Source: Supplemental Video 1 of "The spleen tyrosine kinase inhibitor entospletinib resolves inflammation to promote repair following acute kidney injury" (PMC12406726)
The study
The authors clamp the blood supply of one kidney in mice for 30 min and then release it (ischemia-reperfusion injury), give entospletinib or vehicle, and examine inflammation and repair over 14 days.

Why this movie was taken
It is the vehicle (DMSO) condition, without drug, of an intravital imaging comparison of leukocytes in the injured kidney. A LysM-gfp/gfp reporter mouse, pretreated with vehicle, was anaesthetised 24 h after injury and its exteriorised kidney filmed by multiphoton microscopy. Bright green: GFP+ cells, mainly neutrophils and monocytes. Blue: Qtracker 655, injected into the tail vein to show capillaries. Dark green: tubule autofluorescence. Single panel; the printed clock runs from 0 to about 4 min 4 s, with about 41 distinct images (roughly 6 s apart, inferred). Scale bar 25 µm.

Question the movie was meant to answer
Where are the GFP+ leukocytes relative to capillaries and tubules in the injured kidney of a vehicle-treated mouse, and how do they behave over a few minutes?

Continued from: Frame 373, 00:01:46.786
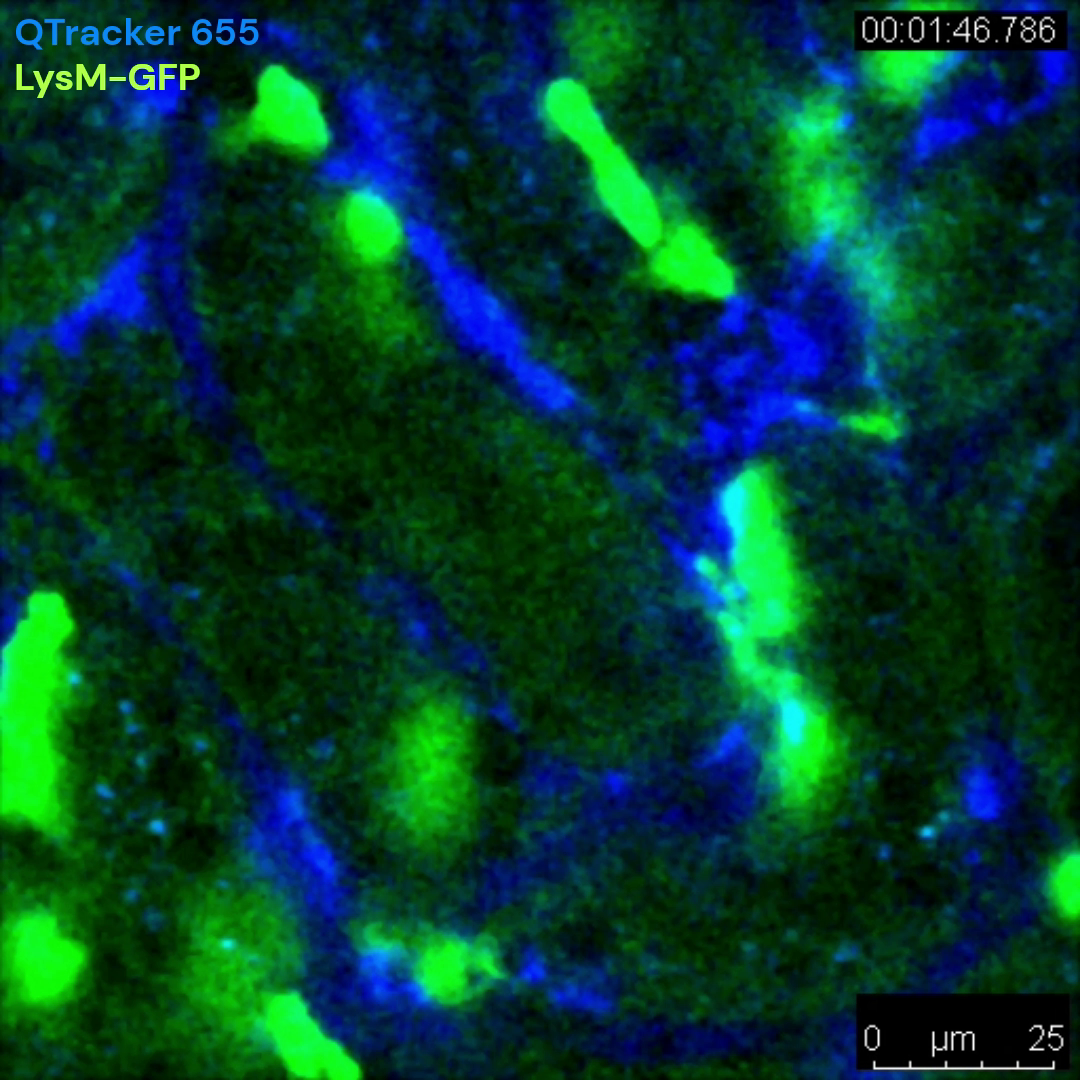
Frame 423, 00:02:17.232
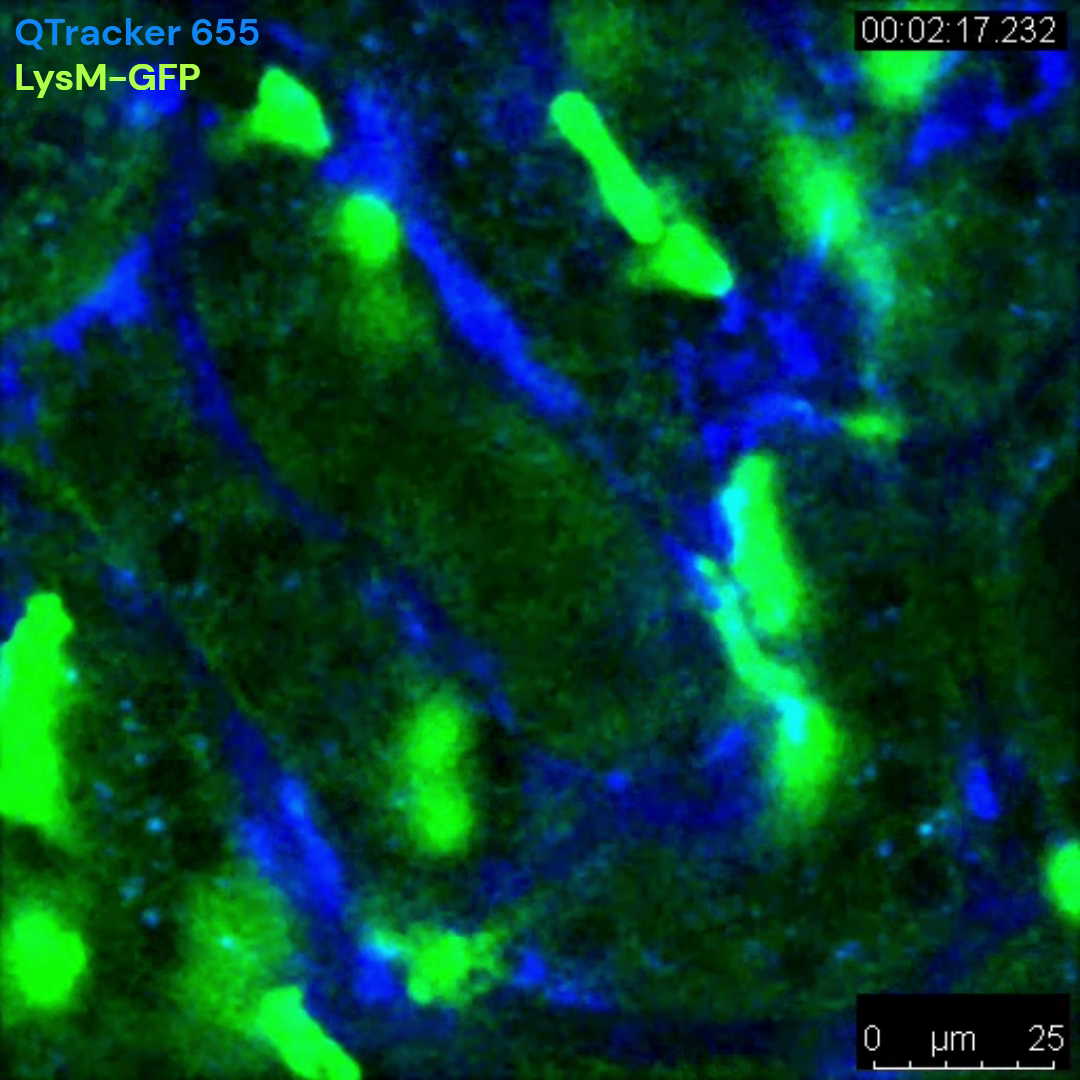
The blurred LysM-GFP+ cell at the plexus edge has kept moving toward its neighbour: its rear has advanced another 5 µm, about 9 µm in the last minute, and its brightest part now lies where the two cells meet, against a Qtracker-filled vessel. A cell of steady length shifting rear and body together is probably crawling, although blur leaves its depth uncertain.

The lower central cell, which had been withdrawing from its vessel as a blur, becomes clearer. Its signal first narrows, then brightens into two lobes joined by a waist, over 20 µm long overall. The signal could be one cell squeezed in the middle or two in contact. GFP brightens modestly across the field, so both the cell rising and a slight depth shift may contribute.

In the file, the far end of the two joined upper cells draws in by about 2 µm while the lowest cell holds its place beside Qtracker, suggesting contraction without travel.

In the large cluster, the bridge now reads as a smooth ribbon hugging the Qtracker-filled capillary, with a dark gap beside the upper lobe. It may be a separate elongated cell, or a process of the lower one, rather than a simple waist.

Qtracker in the lower-left capillary is fuller, so plasma still fills this vessel despite the retained leukocytes nearby.

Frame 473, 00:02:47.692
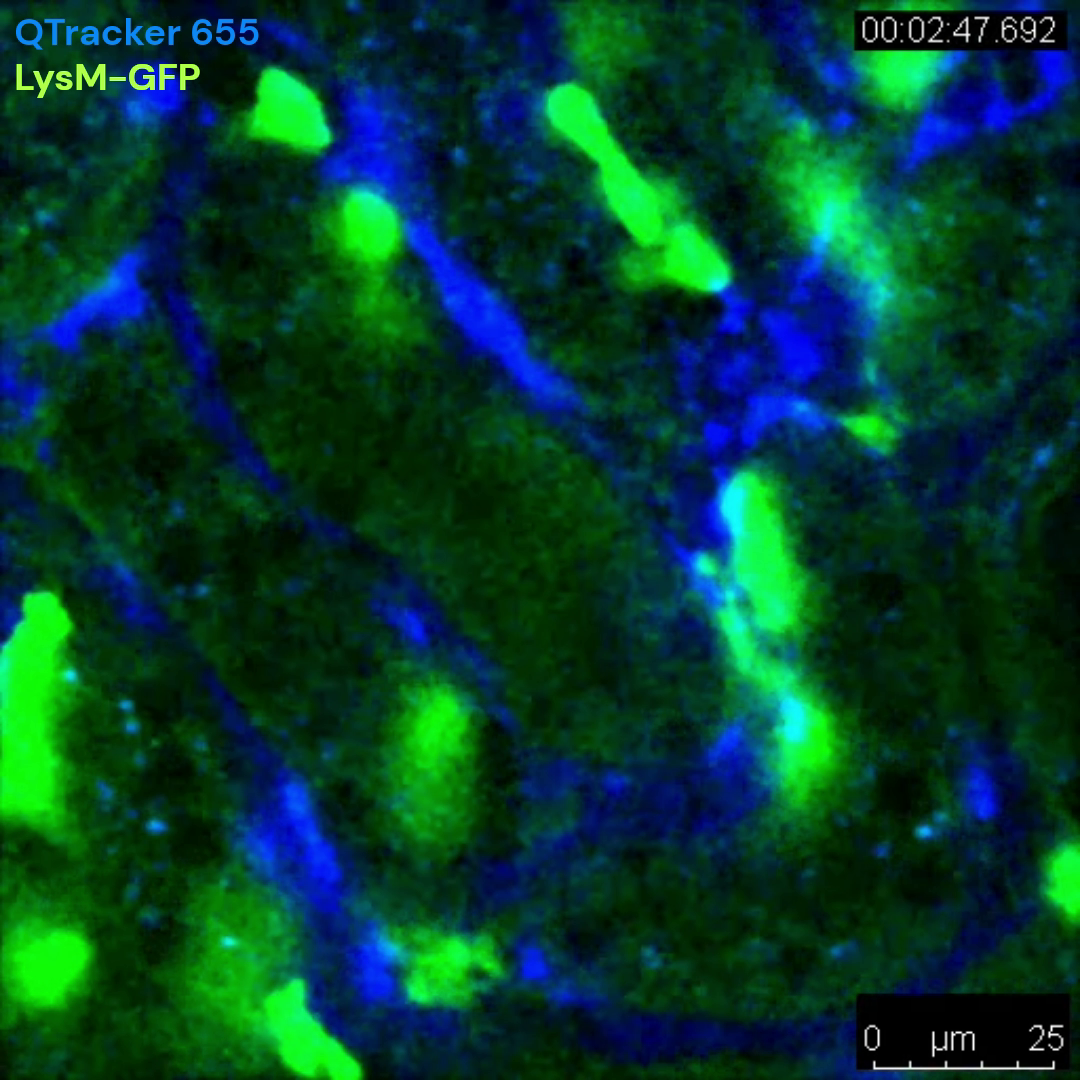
The lower central LysM-GFP+ leukocyte is starting to shift its weight back toward the capillary. Both its lobes persist at first, then the far one fades to a haze while the end nearest the capillary stays bright and edges 1 to 2 µm nearer. One cell probably moved or tilted its bulk that way, though a second cell leaving the plane would look the same, and the field as a whole dims a little.

The cell at the plexus edge draws its rear in by another 3 to 4 µm while its front stays against its neighbour, so its travel is ending in contact.

In the file, the two joined upper cells again show a rounded head, a neck and a body, as expected where one cell meets the next, and their far end re-extends about 1 µm. The lowest cell holds its place, so this is stretching without travel. In the large cluster, the ribbon breaks into dim patches with Qtracker between them while both lobes remain; perhaps a thin process is thinning or sliding in depth.

Qtracker now runs continuously through the formerly broken stretch of the lower-left capillary, and a vessel curving along the bottom tubule also becomes clearer. Plasma may be refilling these segments, but such simultaneous gains, with the small branched cell dimming, suggest a slight depth change contributes.

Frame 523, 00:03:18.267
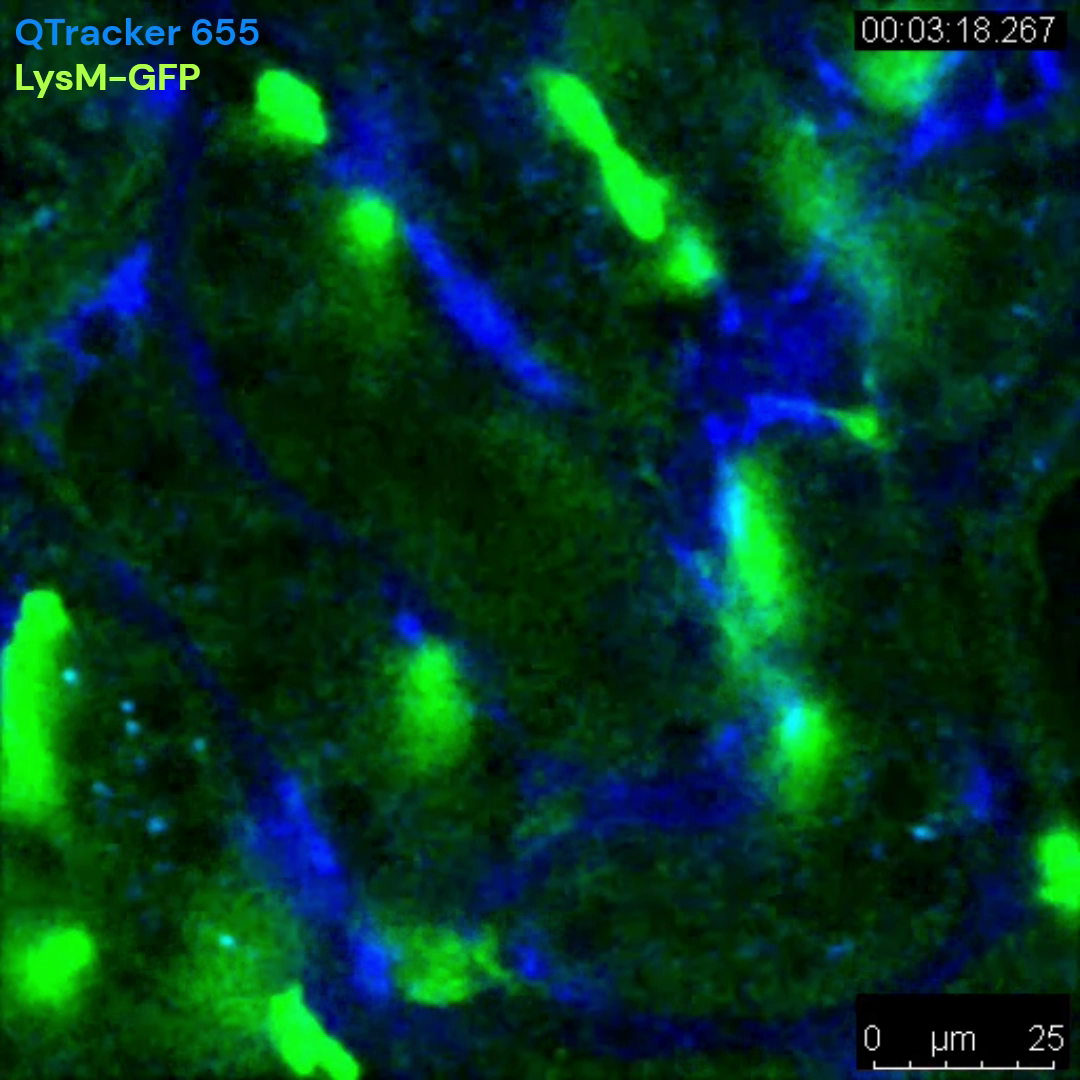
The lower central LysM-GFP+ leukocyte is moving back toward the capillary it had left. It first gathers in its blurred far side, then its near end narrows and advances, about 5 µm in all, to meet a remaining spot of Qtracker. Rear contraction with front extension fits crawling, though tilt in depth could add to it. As the cell arrives, the plasma line alongside shrinks to that spot, losing about half its area, the reverse of the brightening seen when the cell withdrew. This reciprocity makes it more likely that the cell sits inside the vessel or presses on it, displacing plasma, but a wall marker would be needed to tell.

In the file, the far end of the two joined upper cells extends another 3 µm or so into a taper. The lowest cell shrinks to a small round body, its contact with them narrows, and its opposite tip has drawn back about 2 µm, opening a dark gap to the Qtracker it had been touching.

The large cluster's lobes hold position as the ribbon fades to haze. Several other cells, including the pair at the plexus edge, and the faint end of the straight capillary dim together late in the interval, so a slight depth shift probably contributes to these losses.

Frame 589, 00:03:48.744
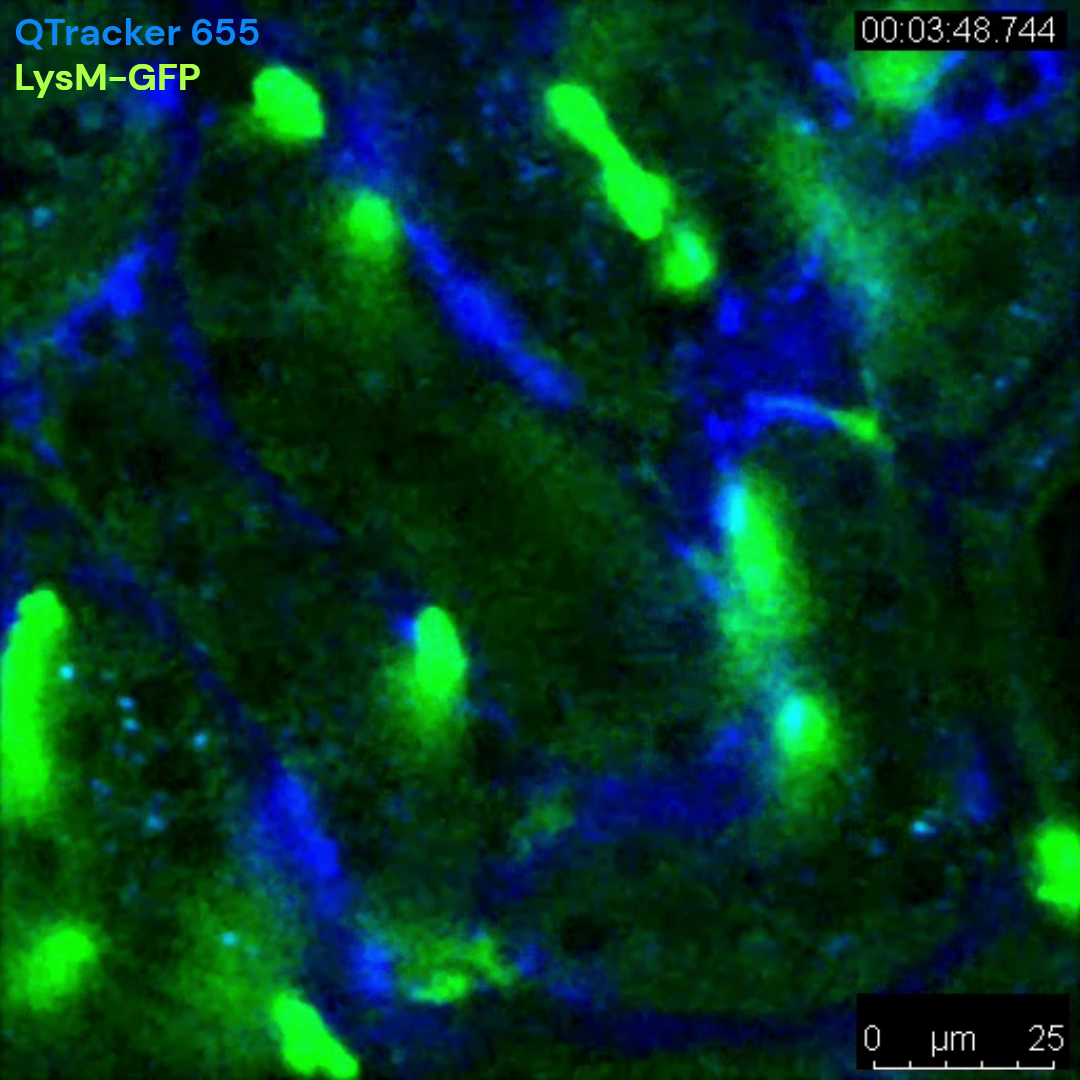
The lower central LysM-GFP+ leukocyte continues toward the capillary and comes into sharp focus. Its blurred near end firms into a compact, tapered body whose tip advances another 4 to 5 µm, in two similar steps, while its far side remains as haze. About 9 µm/min fits crawling, with the cell probably also rising into the section. The tip now passes the Qtracker spot and presses against its side, and the thin plasma line leading to the spot is interrupted. The cell may be squeezing plasma to one side inside the vessel or compressing it from outside; that some plasma persists alongside argues against a complete plug at this spot.

In the file, the two joined upper cells reverse again: their tapered far end draws in by 2 to 3 µm and the body near the third cell thickens, while that lowest cell becomes brighter and rounder. This is probably contraction toward an anchored end, with no net travel.

The branched cell beside the lower-left capillary breaks into brighter patches, perhaps ruffling or tilting in depth. The large cluster's lobes stay put, so most cells are still retained.

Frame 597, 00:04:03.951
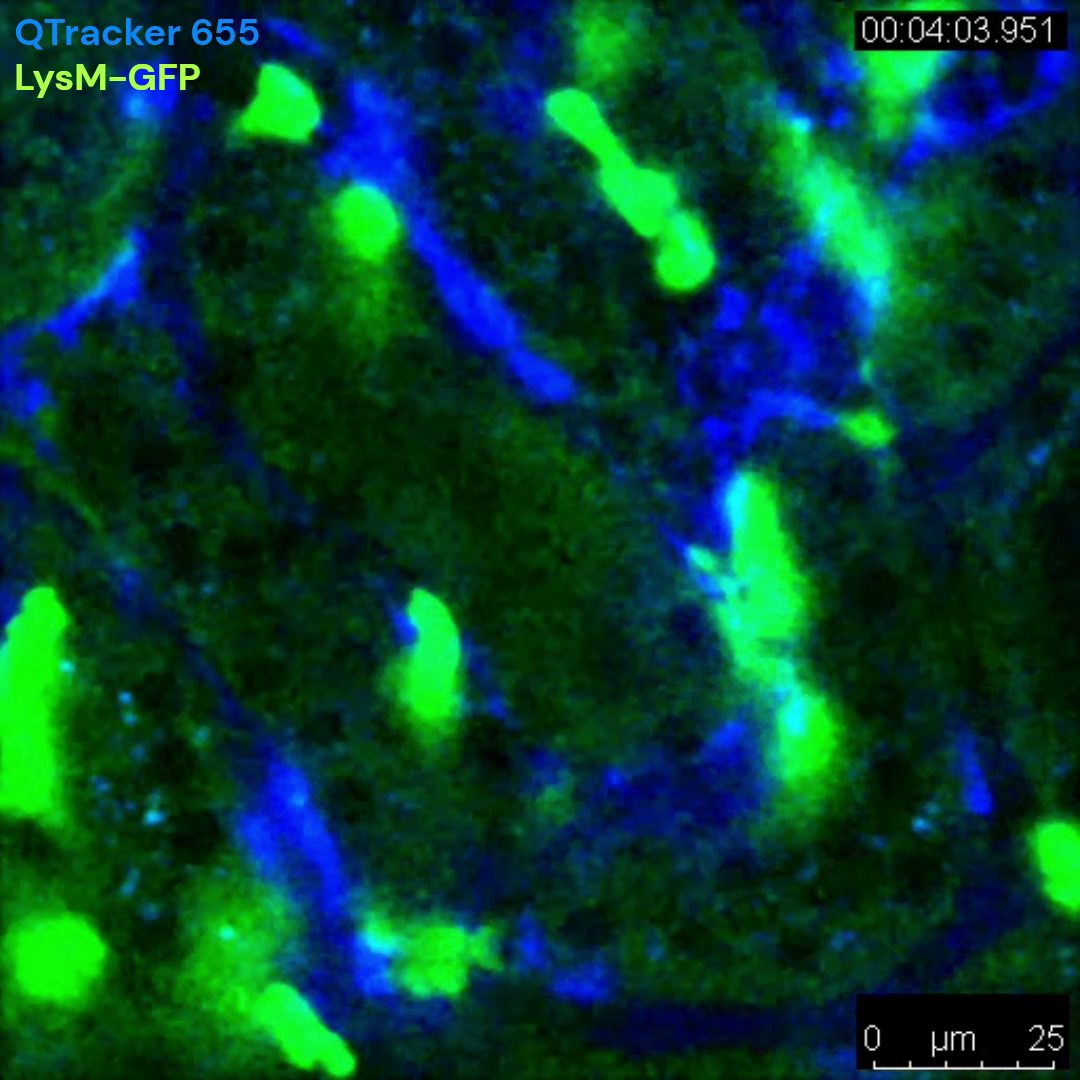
Most LysM-GFP+ leukocytes finish the movie as they began, held in the seams between tubules, and much of this last change is probably a shift in depth. Many cells sharpen together while the long curved capillary and the vessel along the bottom tubule fade, so brighter cells do not mean new arrivals. The branched cell beside the lower-left capillary now appears as one compact body, so the patches I read as possible ruffling were probably a glancing section.

In this new section, the large cluster's lobes join into a nearly continuous column about 50 µm long, consistent with several retained cells packed along one channel. The cells that met at the plexus edge likewise sharpen into one streak nearly 30 µm long against Qtracker.

The lower central cell's tip lies about 2 µm farther on and curves toward the vessel, with plasma now on both sides. This fits a cell inside a capillary with plasma slipping past, but it could also lie between two vessels.

Over four minutes, most of these cells probe, stretch and retract in place, while at least three shift by about 10 to 15 µm: the lower central cell out and back, the compact cell away from the straight capillary, and the cell at the plexus edge toward its neighbour. Exit from the vessels is never shown.

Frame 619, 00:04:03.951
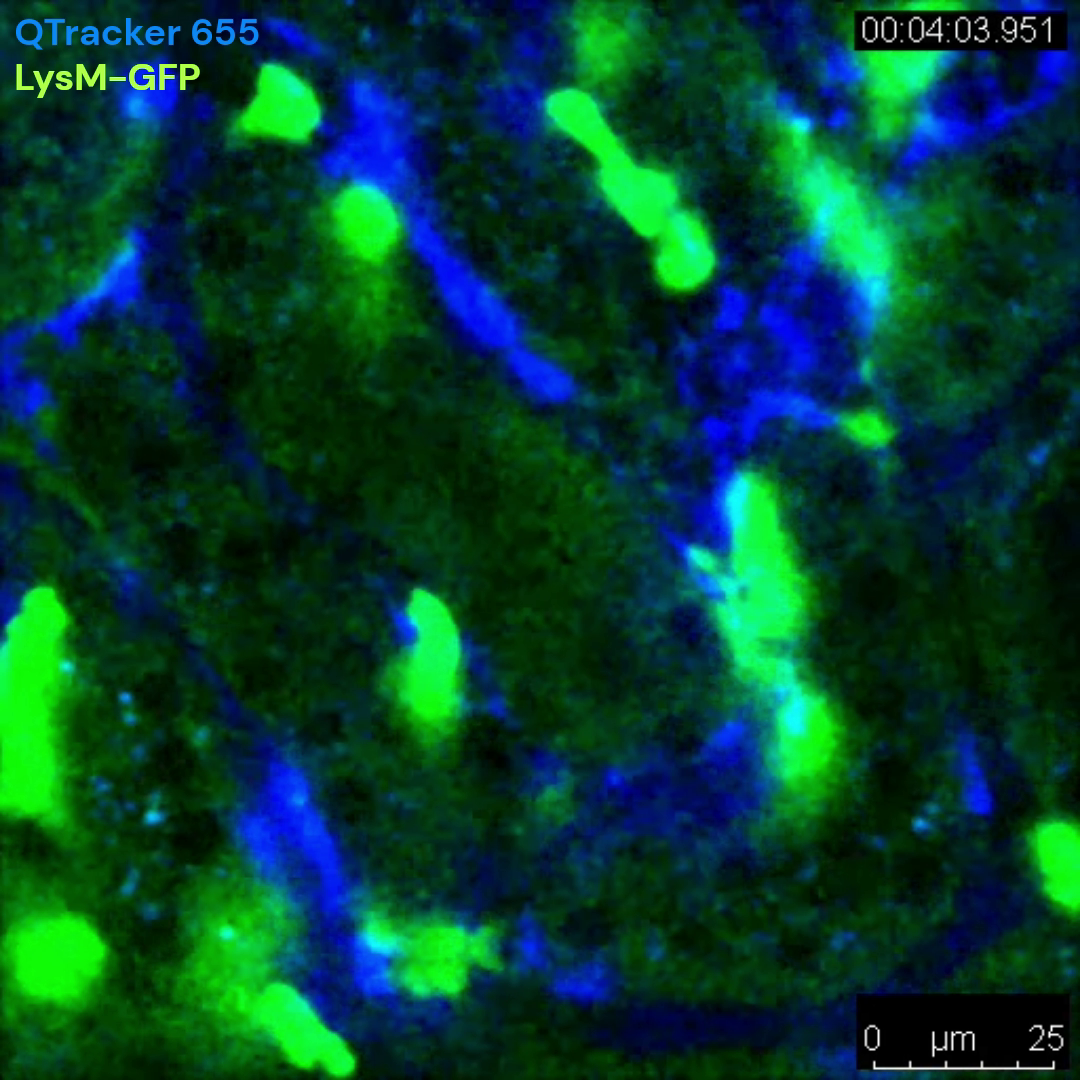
No new biology is recorded here: the clock stays at 4 min 3.951 s and every LysM-GFP+ cell and Qtracker-filled vessel is identical, so this is the last image held on screen. This stillness must not be read as leukocytes arresting or blood flow stopping.

The answer for this vehicle-treated kidney therefore rests on the preceding four minutes. LysM-GFP+ leukocytes stay mostly along the seams between tubules, beside or overlapping capillary plasma. Most change shape and contacts in place, and a few crawl about 10 to 15 µm along or beside these seams. Adhesion to activated endothelium, trapping in narrowed capillaries or residence just outside them could each hold them there, and the movie cannot separate these. It also cannot by itself show what SYK contributes, which needs comparison with entospletinib-treated kidneys.

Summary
In this kidney, 24 h after ischemia, LysM-GFP+ leukocytes (probably mostly neutrophils) sit along the narrow seams between tubules, where peritubular capillaries run. In other studies, injured tubules and endothelium recruit and hold such cells. From 0:00 to 4:04 most stay in place while remodelling, but at least three probably crawl. The compact cell beside the straight capillary stretches away from it by 0:30, draws its vessel end after it between 1:01 and 1:32, and remains as a haze about 10 µm away. A blurred cell at the edge of the Qtracker-filled plexus moves about 10 µm toward its neighbour between 1:16 and 2:48. The lower central cell withdraws about 15 µm from its vessel from 0:15 to 1:16 and returns between 2:48 and 4:04, with movement in depth adding to it. In the file between tubules, the top cell parts from the one below by 0:46, reconnects by 1:16, then the two stretch and contract as one rod; by 3:18 the lowest cell's end has drawn back about 3 µm from Qtracker. The large cluster stays anchored. Qtracker gaps open and close, so some segments probably still receive plasma. Small depth shifts contribute, especially at the end.

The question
Partly answered. GFP+ cells lie mostly between tubules, beside or overlapping Qtracker-filled capillaries, singly, in files or in clusters (0:00, 1:46, 4:04). Most are retained and change shape and contacts; a few travel 10 to 15 µm at roughly 9 to 15 µm/min (0:30, 1:32, 2:17, 3:49), close to the 10 to 16 µm/min of monocytes crawling on endothelium [PMC3898614]. In cisplatin-injured kidney, LysM-GFP+ cells also crawled rather than blocking capillaries [PMC12128961]. The movie does not settle whether cells are inside capillaries or just outside: one optical section lacks a wall marker, and depth changes mimic entry and exit. No extravasation or entry into a tubule is shown. Fast-flowing cells would be missed at about 15 s per image. The companion entospletinib movie shows at most three bright cells or groups in an equal field, against 12 to 14 here, and one crawls about 24 µm; with one field each, this is a contrast, not a measured effect of SYK inhibition.

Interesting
1. The lower central cell leaves and returns to nearly its starting place, while nearby Qtracker area roughly triples and then shrinks again. It may patrol a capillary, displacing plasma; crawling monocytes make such U-turns [PMC3898614]. Moderate confidence for the excursion, low for its location. Label endothelium (anti-CD31) and film z-stacks.

2. Leukocytes in the file elongate, neck and reconnect without dispersing, and the plexus-edge cell crawls until it meets another. They may be squeezed single-file in a narrowed capillary, or adhering and signalling to each other. Moderate confidence that several cells are present, low on cause. Use a membrane label, track red-cell flow, and block integrins (Mac-1 or LFA-1) or deplete neutrophils.

3. Small puncta with signal in both channels persist in the tubule beside the lower-left capillary, and puncta are also abundant in tubules of the companion movie. They may be autofluorescent lysosomes or, less likely, cell debris or Qtracker taken up by epithelium. Low confidence on identity. Image before Qtracker, compare uninjured kidney, take emission spectra and stain LAMP1.

